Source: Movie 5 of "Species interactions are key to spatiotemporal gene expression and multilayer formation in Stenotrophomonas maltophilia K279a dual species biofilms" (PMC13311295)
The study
The authors grow biofilms of S. maltophilia alone or with another bacterium, film them live in 3D, and follow where and when chosen genes are expressed using fluorescent reporters.

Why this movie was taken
It follows one respiration gene, smlt4401 (cyoA, cytochrome c oxidase subunit). S. maltophilia K279a carries a plasmid in which the smlt4401 promoter drives mScarlet (red), so red reports promoter activity, not simply cell presence. Pseudomonas aeruginosa PAO1 carries constitutive sfGFP (green). Columns, by printed labels: left, K279a reporter alone; middle, K279a reporter with PAO1, green channel turned off; right, the same co-culture with both channels. Rows: oblique 3D view, top view, side view. In co-culture both species were inoculated together at equal cell numbers. Static growth, 10% LB, 37°C. Printed clock 0 to 72 h; scale bar 40 µm (top views). The methods describe lattice light sheet imaging; the movie legend says confocal.

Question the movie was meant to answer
Does the presence of PAO1 affect smlt4401 reporter signal in K279a during biofilm growth, and if so, when and where?

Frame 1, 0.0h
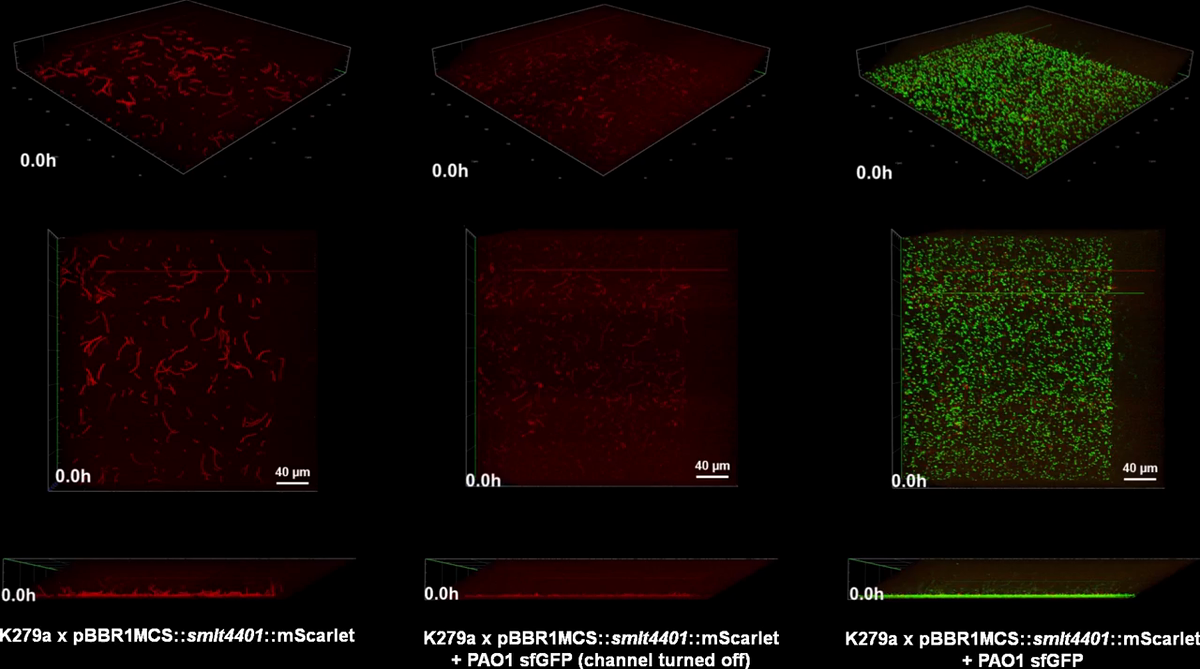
Two bacteria are settling on a submerged surface, where biofilm growth will set up competition for space, nutrients and oxygen. *S. maltophilia* K279a depends largely on aerobic respiration: electrons pass along its membrane chain to terminal oxidases, which reduce oxygen and help power ATP synthesis. In *E. coli* the cyo oxidase serves when oxygen is plentiful, but in *Rhizobium etli* it is needed for adapting to low oxygen [PMC4274787], so its signal alone does not reveal the oxygen level. K279a was earlier found to transcribe cyoA strongly in dual-species biofilms [PMC10714729]. PAO1 could alter respiratory demand by consuming oxygen or by releasing inhibitors such as cyanide and quinolone N-oxides; neither is measured here. Because mScarlet is stable, it reports accumulated promoter output and will lag behind any shutdown.

At clock zero, both cultures are thin, surface-bound layers. Alone, K279a already has measurable promoter output, in sparse, curved filaments or chains often tens of micrometres long, some rising slightly off the surface. With PAO1, the reporter appears mostly as smaller, dimmer specks among a dense, even carpet of short sfGFP-bearing rods. Despite equal inoculation, PAO1 dominates the visible surface, probably through better attachment or growth before imaging began. In the paper's companion movie, K279a with a constitutive label does form filaments beside PAO1 at this stage, so PAO1 does not simply prevent them. Here, filaments may be present but poorly reporting, or fewer may have attached; without a constitutive K279a marker, these cannot be separated. This starting difference must be considered when judging later changes.

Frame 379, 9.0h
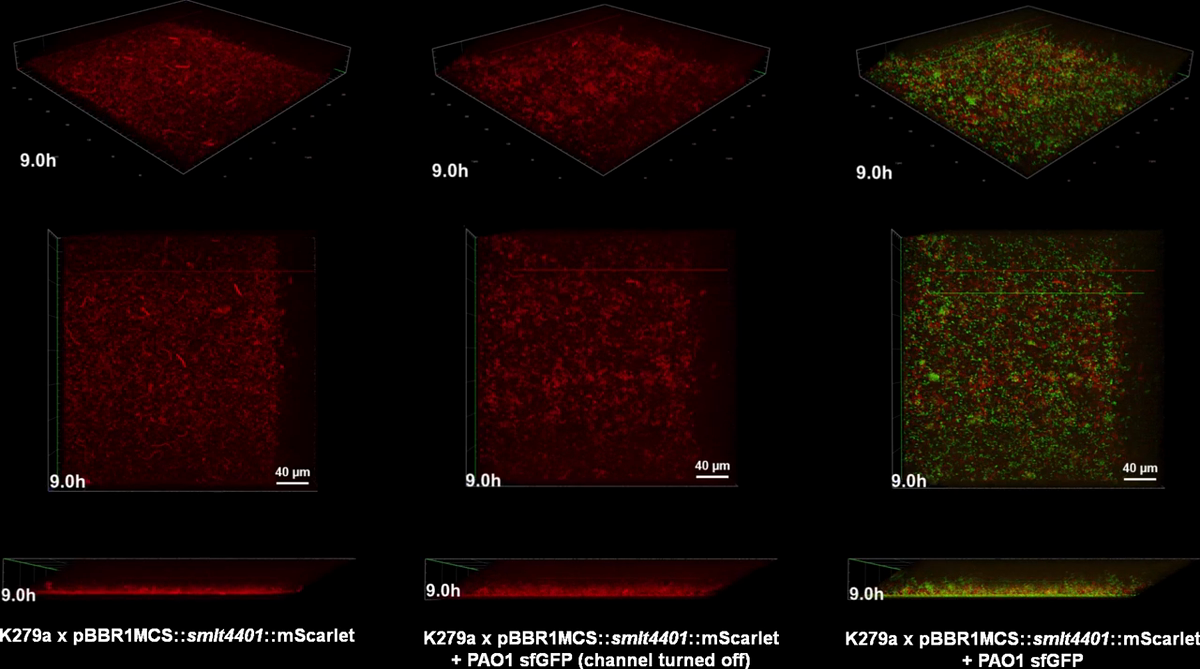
K279a establishes itself in both cultures, but with different architecture. Alone, its filaments crowd the surface within the first hour, and the signal is highest at about 1.5–2 h. By 3 h they have largely given way to an even carpet of short, dimmer cells that deepens only slightly through 9 h. The rapid filling suggests many arriving cells as well as growth; division of filaments, with dilution of stable mScarlet, would explain the dimming. K279a carrying a constitutive label crowds and dims in the same way in the paper's companion movie, so this sequence need not reflect a change in the cyoA promoter. A few long, bright cells persist, perhaps because their division is delayed.

With PAO1, reporter output lags, then appears in scattered patches from about 3 h. These enlarge, brighten and partly merge, consistent with microcolony growth, and rise off the surface among PAO1 clusters. By 9 h the co-culture's base is still somewhat dimmer than that of K279a alone, but its deeper layer gives a slightly higher total, so PAO1's early dominance did not exclude K279a. More cells or stronger promoter activity could explain the gain. PAO1's basal carpet thins and dims quickly, reaching its lowest at about 3–4 h, then begins a slow recovery. Detachment, gathering into raised clusters or, possibly, oxygen-limited sfGFP maturation could explain that early loss.

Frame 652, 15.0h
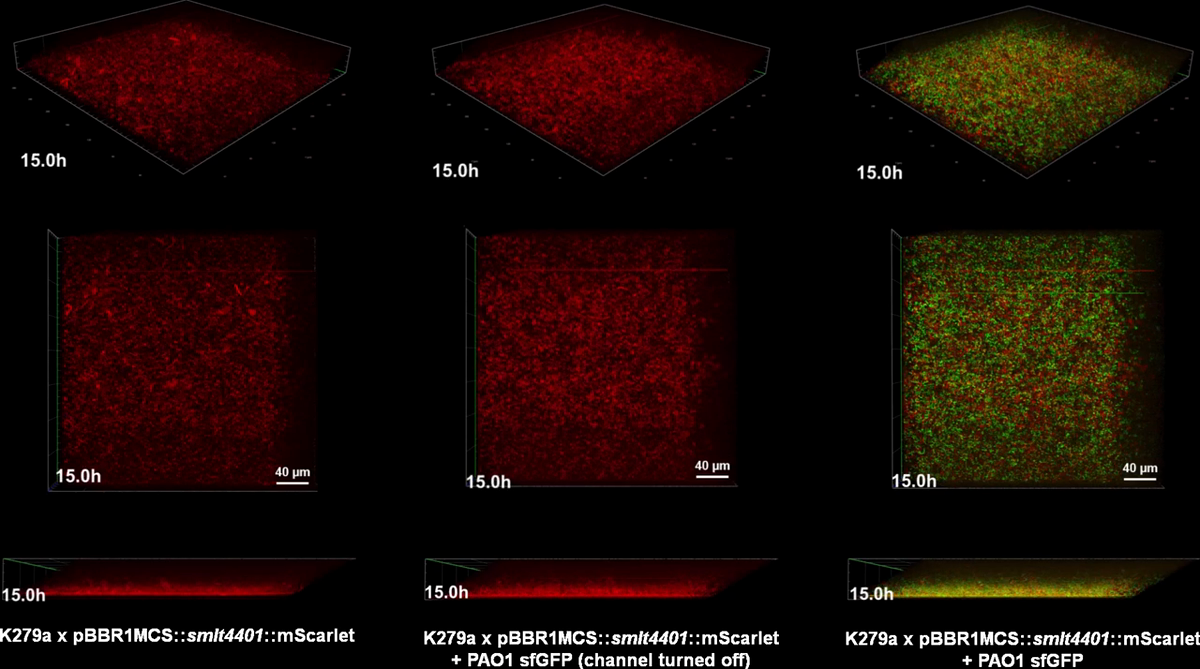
The co-culture is shifting from scattered clusters to a continuous mixed layer. PAO1's larger raised clusters shrink and are largely gone by about 11–12 h, while its short rods progressively refill the surface to form a dense carpet by 15 h. Cells dispersing from clusters and resettling could contribute, alongside division and recruitment from the liquid. This recovery makes lasting PAO1 loss, or sustained failure of sfGFP maturation, less likely explanations for the earlier thinning.

K279a persists through this expansion: its reporter-positive patches fill in and become more even, interspersed with PAO1 at close to cell scale. Their total signal now moderately exceeds that of K279a alone, which changes more slowly, gaining coarser clumps and a few small raised aggregates. PAO1 therefore causes no visible net suppression here. Greater K279a retention or growth could explain the difference, as could stronger cyoA promoter output as neighbours alter oxygen or respiratory stress; stable mScarlet would hide a recent decline.

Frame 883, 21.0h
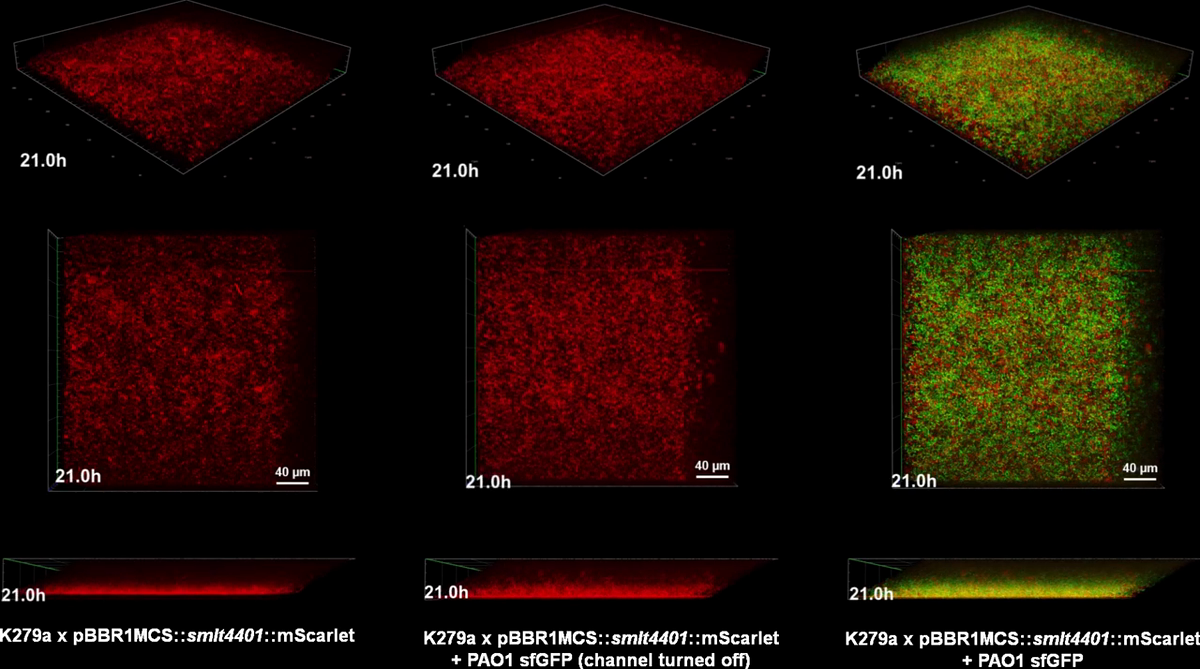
The mixed biofilm is now building upward, while K279a alone remains a thin basal sheet. In co-culture, the reporter-bearing layer gradually becomes deeper and more uneven, reaching visibly higher than in monoculture. PAO1 also becomes denser and brighter, with a PAO1-rich fringe above the mixed base by 21 h. K279a is therefore being carried into, or growing within, a shared three-dimensional layer rather than being simply buried. PAO1 matrix could provide that scaffold, though matrix is not labelled.

Alone, K279a's reporter stays flat or dips slightly until about 19 h, and its few raised aggregates come and go, suggesting weak anchorage. It then brightens over 20–21 h into a coarser basal mesh, narrowing the gap with co-culture. Renewed growth or stronger cyoA promoter output could explain this late rise. The co-culture's remaining excess lies partly in its added height, so greater K279a biomass could account for it without higher expression per cell.

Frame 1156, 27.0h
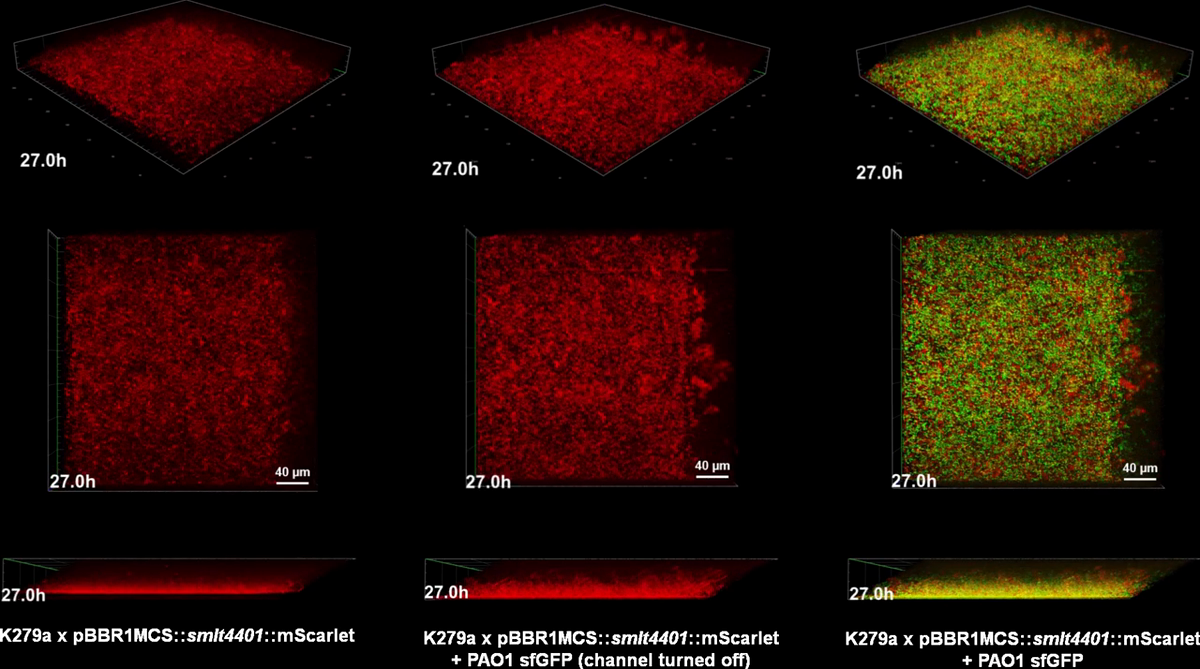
K279a is now building its own raised aggregates out of the mixed biofilm, just after its basal signal alone has caught up with the co-culture. Alone, K279a brightens strongly from 21 h and peaks at about 24–24.5 h, when its basal layer is as bright as, or slightly brighter than, that of the co-culture. It then loses about a tenth of its signal by 27 h as its coarse mesh evens into a fine lawn. Its side profile stays low, so PAO1 is not needed for strong basal cyoA output. Renewed growth or a burst of promoter activity, followed by dilution or cell loss, could explain this rise and fall.

With PAO1, the reporter keeps rising steadily, and the cultures differ most in where reporter-positive cells accumulate. Small reporter-bearing clumps appear above the co-culture's base from about 24 h and enlarge into rounded lobes by 27 h, clearest along one margin, where the slanted volume exposes upper layers. They contain little PAO1 signal, and the PAO1-rich fringe seen at 21 h thins as they rise, leaving PAO1 mainly interspersed through the base. Local K279a growth and cell–cell adhesion would produce such lobes, while upper PAO1 cells probably disperse or are overgrown. Being nearer the liquid, the lobes may also receive more oxygen, which would favour mScarlet maturation, but biomass alone could explain their signal.

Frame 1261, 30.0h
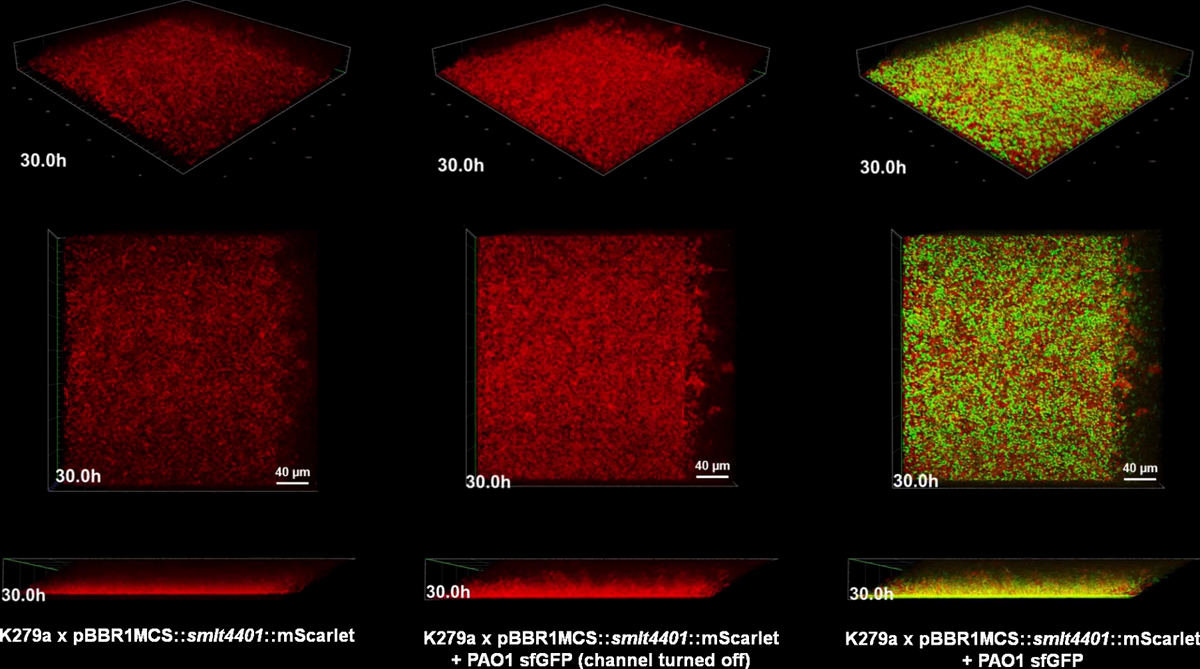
The two cultures are now diverging in the basal layer. PAO1 changes first: between about 27 and 28.5 h its bright basal cells roughly double in coverage and form coarser patches interspersed with K279a. K279a's signal is unchanged over that hour, which argues against simple refocusing. So fast a change, confined to the base, may combine division with recruitment from upper layers or brighter individual cells.

K279a's reporter changes little until about 28.5 h, then brightens and evens out through 30 h, closing the dark gaps of its earlier mesh. The raised K279a lobes persist but become smaller and more broken, so they are not the source of this gain. Both species are therefore gaining signal in the same layer, arguing against simple displacement. K279a may be dividing into the remaining spaces, or PAO1's oxygen use or respiratory inhibitors may be raising cyoA output; the sequence alone cannot show cause.

Alone, K279a holds an almost constant signal and height over these three hours. The rise is therefore specific to the co-culture rather than a general effect of culture age or illumination.

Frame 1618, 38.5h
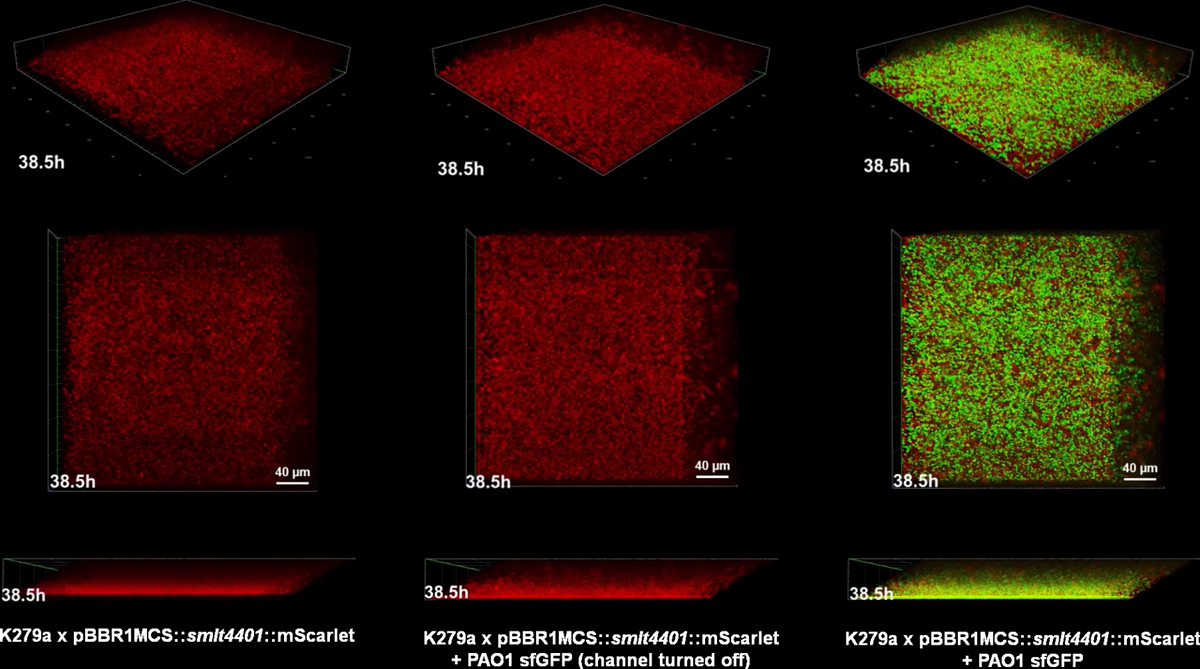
K279a's basal advantage in co-culture peaks and then recedes. Its reporter brightens slightly further to about 31–32.5 h, then fades steadily through 38.5 h as dark gaps reopen between cells. PAO1 adds only a little basal cover over this time; its gain is mainly above the base, where it reappears by 38.5 h. K279a thus loses much of its signal before PAO1 has filled much more of the base, so displacement by PAO1 is at best a partial explanation. Because mScarlet is stable, lower promoter output would need dilution by division or protein turnover to produce this fading; loss of K279a cells could do so directly, as could weaker fluorophore maturation in newly made protein if oxygen has run low. The raised K279a lobes also break into smaller, scattered clumps, some higher above the base, consistent with detachment or dispersal.

Alone, K279a dims slightly to about 34 h and then holds nearly level, without gaining depth. That stability makes bleaching a weak explanation for the co-culture's decline. The reporter gap is therefore narrowing: PAO1's association with higher signal was strongest near 31–32 h and was not sustained at that level.

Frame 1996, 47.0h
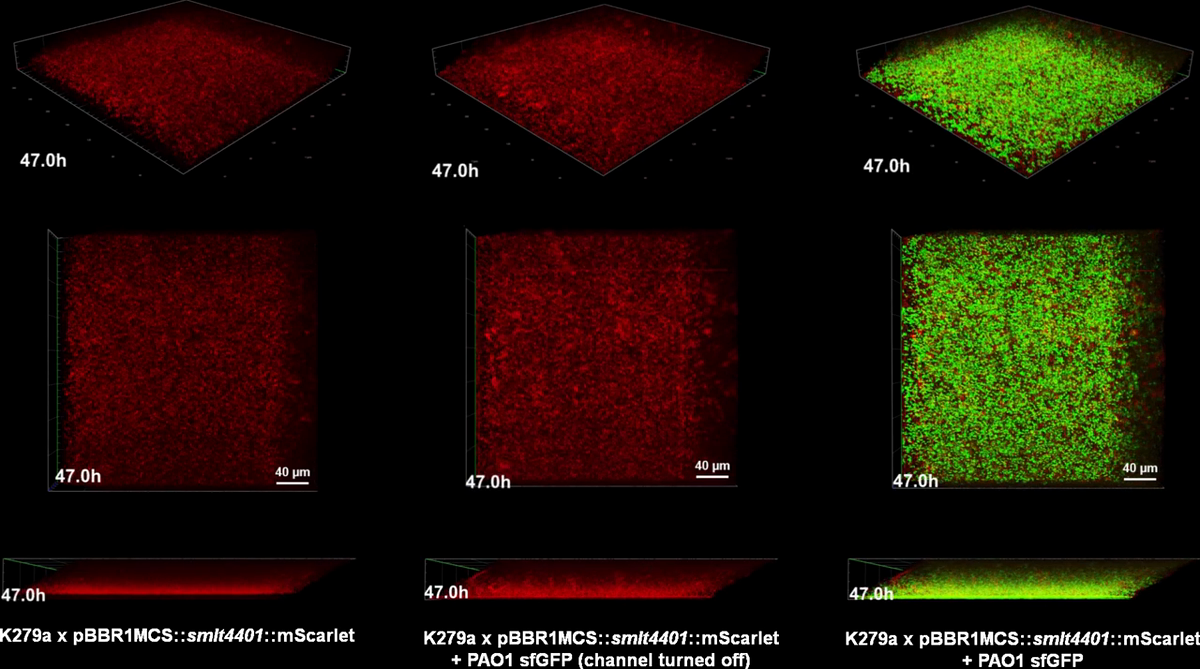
PAO1 is now taking over the mixed layer, while K279a retreats into clusters. PAO1's basal carpet becomes denser and brighter, mostly by 43 h and with smaller gains afterwards, and the side view shifts from near-balanced overlap to PAO1 dominance. Over the same period K279a's even basal signal thins, and from about 43 h small, bright reporter-positive clumps stand out across it, with others persisting above the base. Tight K279a adhesion could let these groups hold space as PAO1 fills in around them. Locally stronger cyoA output is an alternative, since clump brightness also depends on cell packing. K279a's fading is slower now than before 38.5 h, although this is when PAO1 gains most, so the two are not tightly linked.

Alone, K279a holds steady until about 44 h, then loses signal and becomes finer-grained. PAO1 displacement therefore cannot be the whole explanation for fading; nutrient depletion, slower expression with dilution, or cell loss could affect both cultures. By 47 h the co-culture's base is no longer clearly brighter than that of K279a alone. Its remaining excess, roughly a quarter to a third in the summed side view, comes from a deeper, more uneven layer, so PAO1's expansion has not produced net suppression relative to monoculture.

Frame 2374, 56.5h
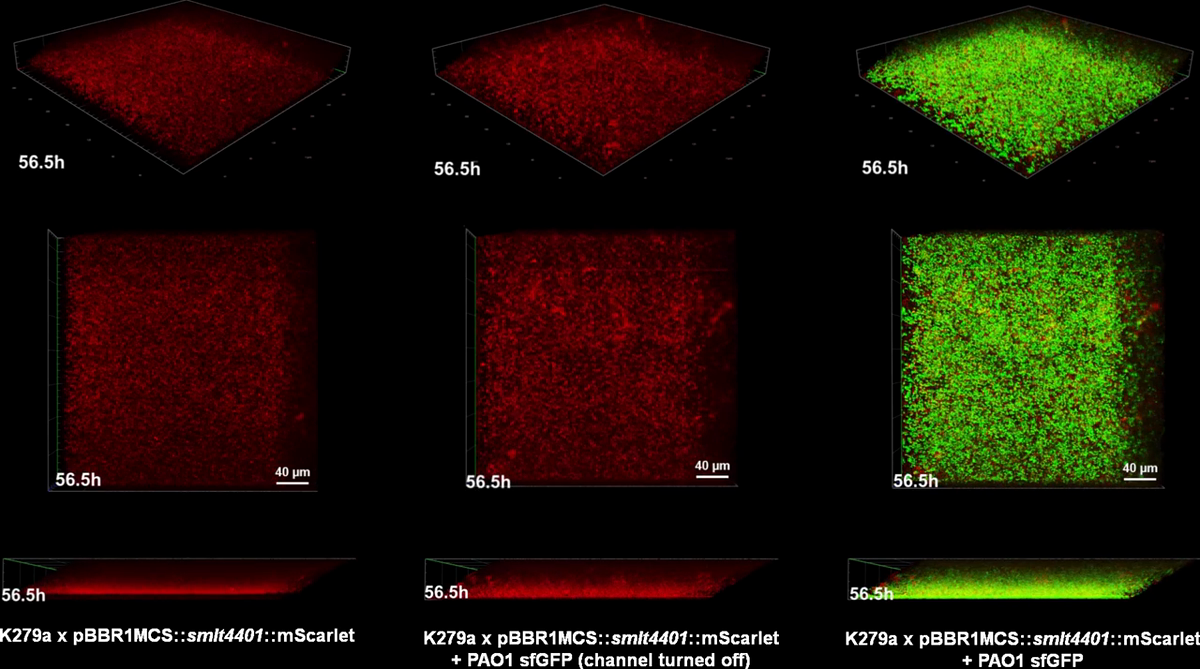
The mixed biofilm is settling into coexistence, with PAO1 dominant but K279a not eliminated. PAO1's dense carpet changes little from 47 to 56.5 h, so its rapid takeover has slowed, perhaps because space, nutrients or oxygen now limit net growth. K279a remains in the gaps as small, reporter-positive groups. Its basal signal dips slightly and looks patchier through about 53–55 h, then partly recovers in coarse patches by 56.5 h. Above the base, individual clumps come and go, with one bright aggregate at the margin at the end, suggesting continued detachment and regrowth or reattachment.

Alone, K279a stays a thin, fine-grained lawn, with a similarly small dip and late recovery. These parallel changes fit a shared influence such as nutrient supply better than a response specific to PAO1, though they are small. The co-culture keeps a modest reporter excess, mostly in clumps and added height; cell packing or stronger cyoA output per cell could each explain it.

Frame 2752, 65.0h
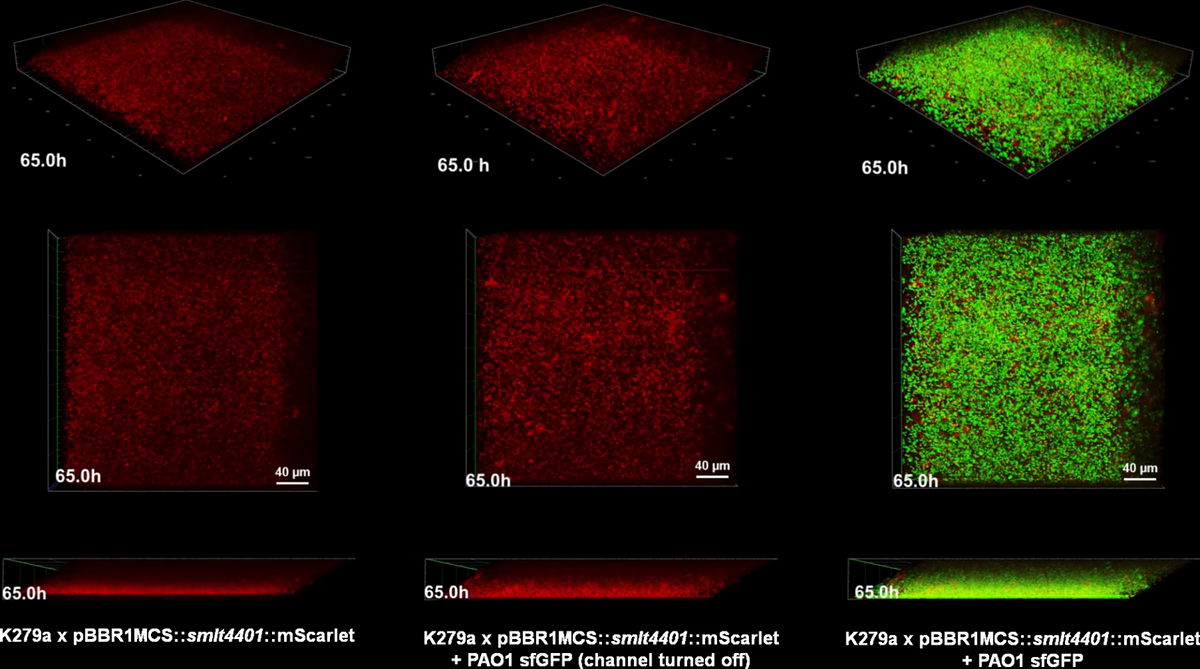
The mixed biofilm is holding a near-steady state in which PAO1 dominates without removing K279a. PAO1's carpet keeps its density and depth from 56.5 to 65 h, and K279a groups remain interspersed through it, so neither species makes a sustained net gain. Balanced division and loss, or slow growth under nutrient or oxygen limitation, would both look like this. K279a's coarse basal patches shift without building into a lasting recovery.

Turnover is clearer among K279a's clumps: a bright one appears at one margin by 64 h and is weaker by 65 h, while the aggregate at the opposite margin is replaced by smaller ones. Such rapid changes favour arrival, movement and detachment of preformed clumps over the regrowth suggested earlier.

Alone, K279a remains a thin, even lawn. The modest reporter excess with PAO1 therefore persists in clumps and added height, still without showing stronger *cyoA* promoter activity per cell.

